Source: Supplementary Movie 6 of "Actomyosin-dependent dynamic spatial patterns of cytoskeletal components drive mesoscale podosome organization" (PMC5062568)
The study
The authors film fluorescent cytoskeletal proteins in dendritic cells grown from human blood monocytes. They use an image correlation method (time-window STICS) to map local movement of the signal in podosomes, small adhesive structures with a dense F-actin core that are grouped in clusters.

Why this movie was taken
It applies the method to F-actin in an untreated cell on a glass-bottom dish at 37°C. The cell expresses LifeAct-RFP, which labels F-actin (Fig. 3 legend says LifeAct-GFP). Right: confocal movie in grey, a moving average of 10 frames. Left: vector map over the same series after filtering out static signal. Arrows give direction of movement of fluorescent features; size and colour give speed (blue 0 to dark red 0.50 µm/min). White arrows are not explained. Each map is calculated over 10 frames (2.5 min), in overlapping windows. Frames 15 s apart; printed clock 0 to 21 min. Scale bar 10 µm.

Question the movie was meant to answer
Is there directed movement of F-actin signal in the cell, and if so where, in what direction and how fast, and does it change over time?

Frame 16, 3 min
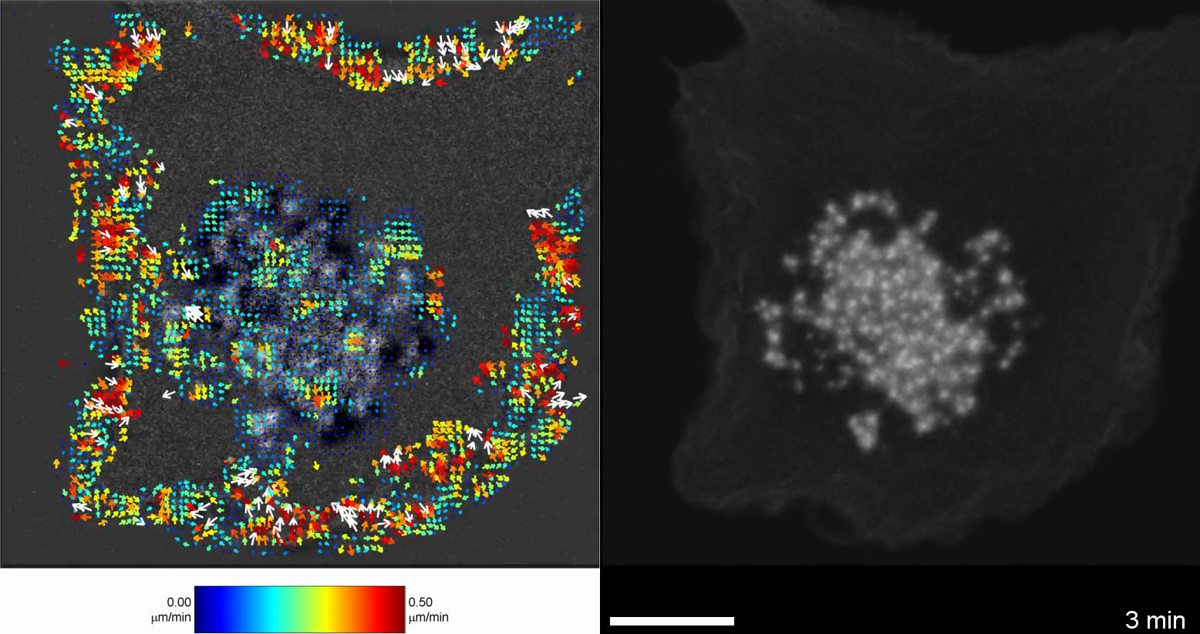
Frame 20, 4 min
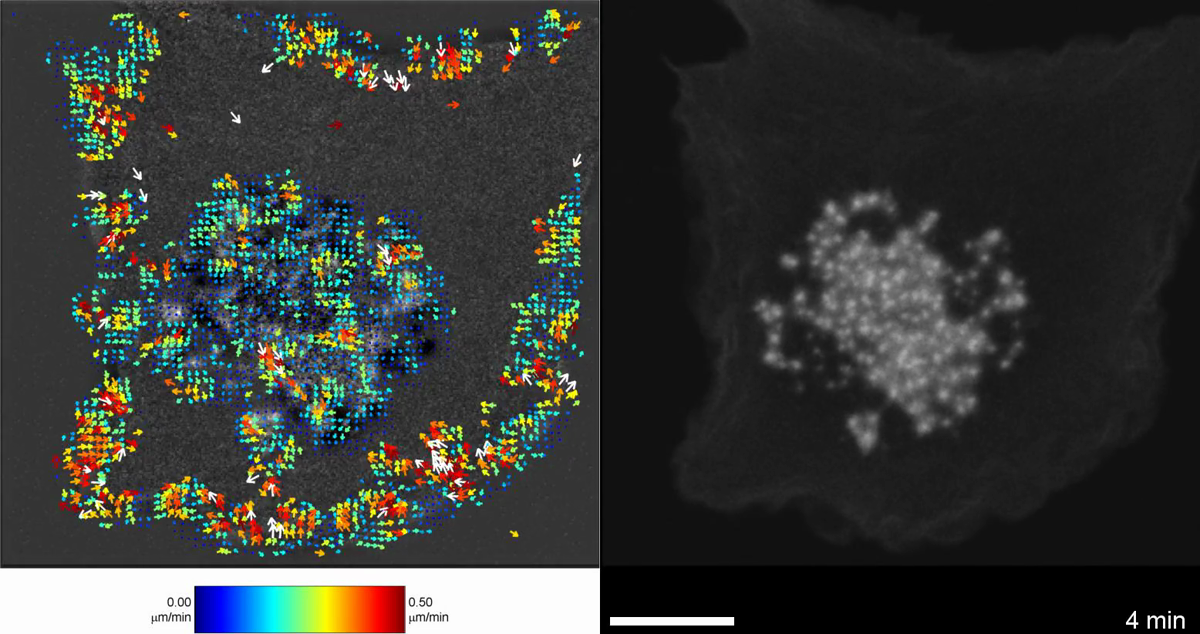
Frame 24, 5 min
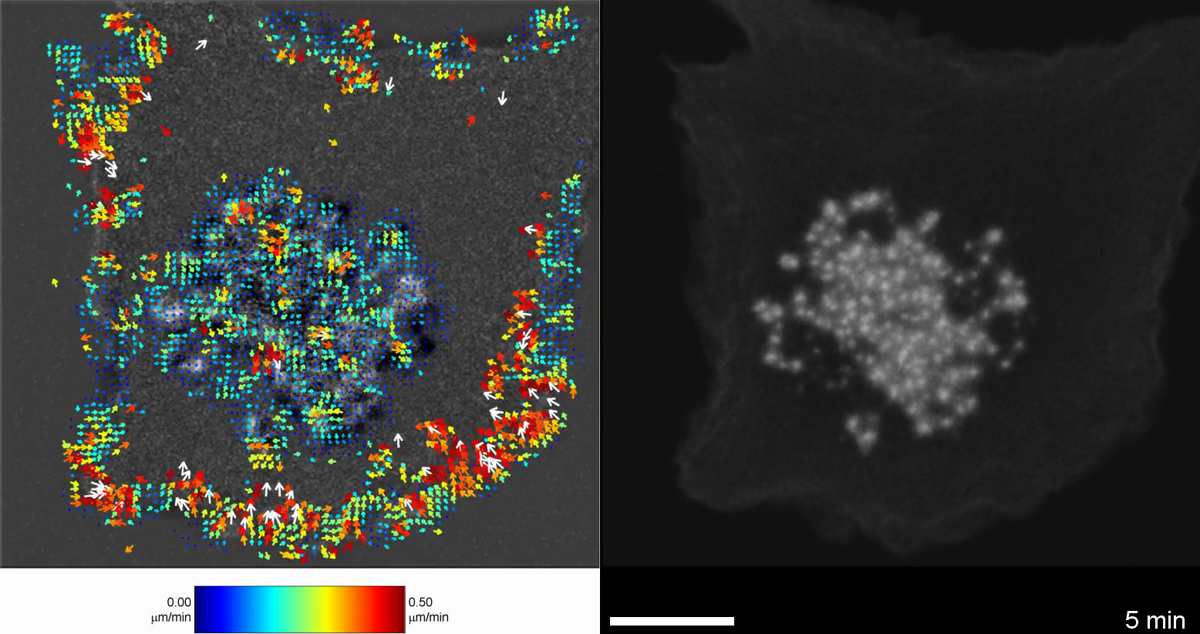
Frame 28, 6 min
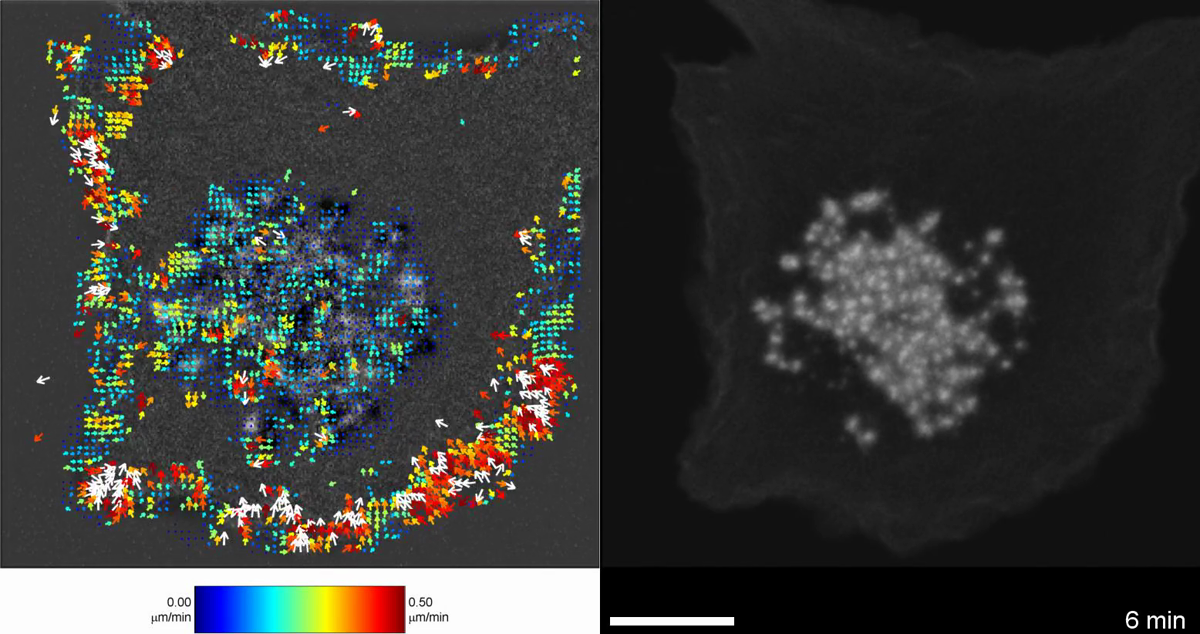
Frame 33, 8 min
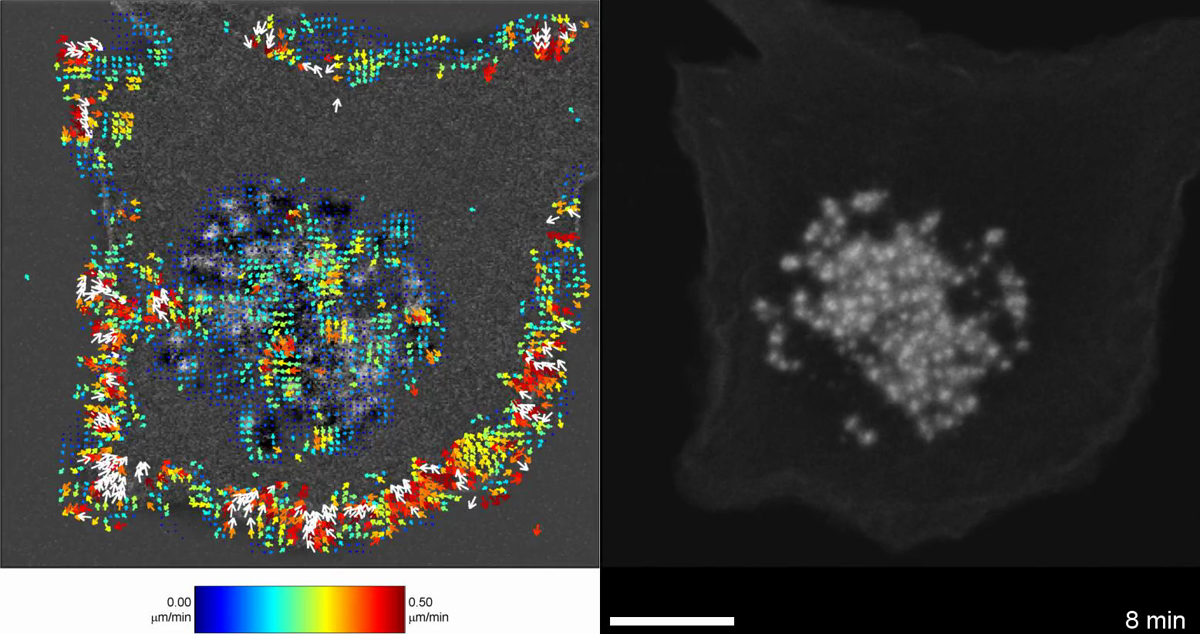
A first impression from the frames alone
Podosome loss seems to advance through the cluster as a front, almost cutting off the lower lobe. Seen: F-actin cores are not lost at random sites. The lower-left flank empties by about 5 min. A notch then deepens at the adjoining lower-left border (about 8-10 min), a gap opens in the lower-right interior (about 14-16 min), and the waist thins (18-20 min) until the lower lobe is nearly detached. The emptied lower-left zone stays mostly free of podosomes. Inference: dissolution may spread to neighbours, through lost tension along podosome-linking filaments or a local signal, and could be an early step in cluster fission. Independent losses that happen to adjoin are the alternative. The notes describe each loss separately but not the progression.

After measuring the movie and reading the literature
Podosome cluster frays in patches, not one front
In this one dendritic cell, filmed for 21 minutes, the cluster of actin feet lost clumps along several of its sides, which thinned a waist, but the clumps did not form one spreading front; why adjoining feet were lost is untested.

First, the limits. This is one cell in one movie. The test that would separate contagion from a shared local environment cannot be run on averaged single-label images, and tension was not measured.

The first reader saw podosomes vanish from the lower-left flank, then a notch, a lower-right gap and a thinning waist, and read this as one front of dissolution moving through the cluster.

Each event is there. Corrected for bleaching, the flank falls from 45% to 12% occupied by about 6 min and stays empty; the notch deepens by 10 min; the lower-right gap opens between 12 and 18 min; the waist narrows from 5.4 to 2.6 um by frame 80. Sharpness, drift and nearby cytosol argue against a focus artefact. But the notch partly refills, and the waist is back to 3.4 um at the last frame with the lobe still joined.

Losses are not randomly placed. Of 149 starting cores, 34 disappear for good, and lost cores adjoin each other twice as often as chance, with edge position held constant. Of 59 lost 1-um tiles, 45 were outermost.

The single front fails the first reader's own test. Neighbouring cores are not clearly lost at closer times (p=0.13; p=0.70 with a looser threshold), though the test detects a planted front even with 4 min of noise. Loss falls into 12 patches; 0 of 6 testable ones exceed chance for a planar order, but five are too small to say much. The right flank empties as early as the lower left. When the lower-right gap opened, 5.4 um of intact cluster separated it from the lower-left void.

Several results go against my reading. Finer tiles show neighbour timing that survives correction for shared cores (p=0.006), and the lower-left sector is ordered inward (rho 0.66, 15 tiles). In comparison cells, neighbour timing was below 0.05 in 4 of 5 and clumping in 3 of 5, with a detector contaminated by edge features. So neighbours share fate at about a micrometre, by contagion, by shared surroundings, or as an edge giving way in pieces.

The text ties this movie to Fig. 3a, which shows only flow. The paper reports rear dissolution in a moving cluster; a review describes the same in myeloid cells, and concave narrowing before fission is known in rosettes. What is left is small: multi-sided fraying of a nearly stationary cluster, seen in 1 cell. I put ordinary patchy turnover at about 70%, short-range contagion at about 15%, and the single front at about 3%.

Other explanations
1. Contagious dissolution from core to core. Needed tests: neighbour timing (run: core level p=0.13 and 0.70 against, tile level p=0.006 for) and separation of contagion from shared environment (cannot be run here; needs unaveraged data, tension or signalling marker, or a local perturbation). For: clumping; timing excess; lower-left inward order; timing in 4 of 5 comparison cells (soft). Against: separate patches; the notch partly refills. Short-range form about 15%; the single front through to the waist about 3%.
2. Rear of a translocating cluster, as in the source paper's Fig. 4e-f. For: lower-left loss with its inward order, some upper-left gain. Against: centroid <0.3 um, right flank lost too. About 7% as the whole story, though the same process in kind.
3. Early cluster fission (an outcome, so it overlaps with any cause). For: waist to 2.6 um. Against: 3.4 um at the last frame, still bridged. Cannot be tested because the movie ends; about 15%.
4. Focus, drift or bleaching. Bleaching is real (core brightness 114 to 83) and was normalised; LoG sharpness 0.0193 to 0.0189, nearby cytosol 31 to 27, drift <=0.12 um. The flank falls from 55.5 to 23.7 grey levels, to below cytosol, so F-actin cores really go there. About 2%.
5. Cores sliding or merging instead of dissolving. Not needed for the emptied flank; not excluded in the dense waist, where tracking failed. About 5%.

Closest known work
Nearest: PMC5062568 (source, opened): spatially ordered dissolution at the rear of a moving cluster. Left as new here: only that a nearly stationary cluster, in 1 cell, loses patches on several sides at once and thins to a waist.
PMC3037472 (opened, passages): in migrating DCs and other myeloid cells podosomes form at the front of a cluster and disassemble at its back, with calpain cleavage of WASP and talin; regional loss tied to polarity.
PMC5765046 (opened): podosome rosettes in Src-transformed fibroblasts become concave and split, possibly by polarised myosin II contractility; similar shape sequence, but another structure and cell type, slower, and with actual separation.
PMC10202956 (opened, passages): neighbouring podosomes oscillate in a correlated way, with waves modelled by actin-monomer diffusion; oscillation, not permanent loss.
PMC9189428, PMC4179490, PMC5802837 (not opened, abstract openings only): coordinated podosome mechanics, TLR-driven disassembly, contractility regulation.

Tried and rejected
Free core tracking by nearest detection: 276 tracks, many births and deaths inside the dense centre from link breaks and flicker (median signal after 'death' 60% of before); replaced by fixed starting sites that must stay dark to the end. First edge-distance measure treated cores as isolated discs; redone with wider closing, but in most comparison cells it still failed. Tile analysis of the other movies failed because the field masks were too sparse and was replaced by core sites, still contaminated by edge features. Frame-difference jump near frame 84 (0.85 vs ~0.45) comes after the events. The moving average blurs loss times by about 2.5 min but does not create spatial clumping. Not run: patch count at other tile sizes; a control separating contagion from shared environment.

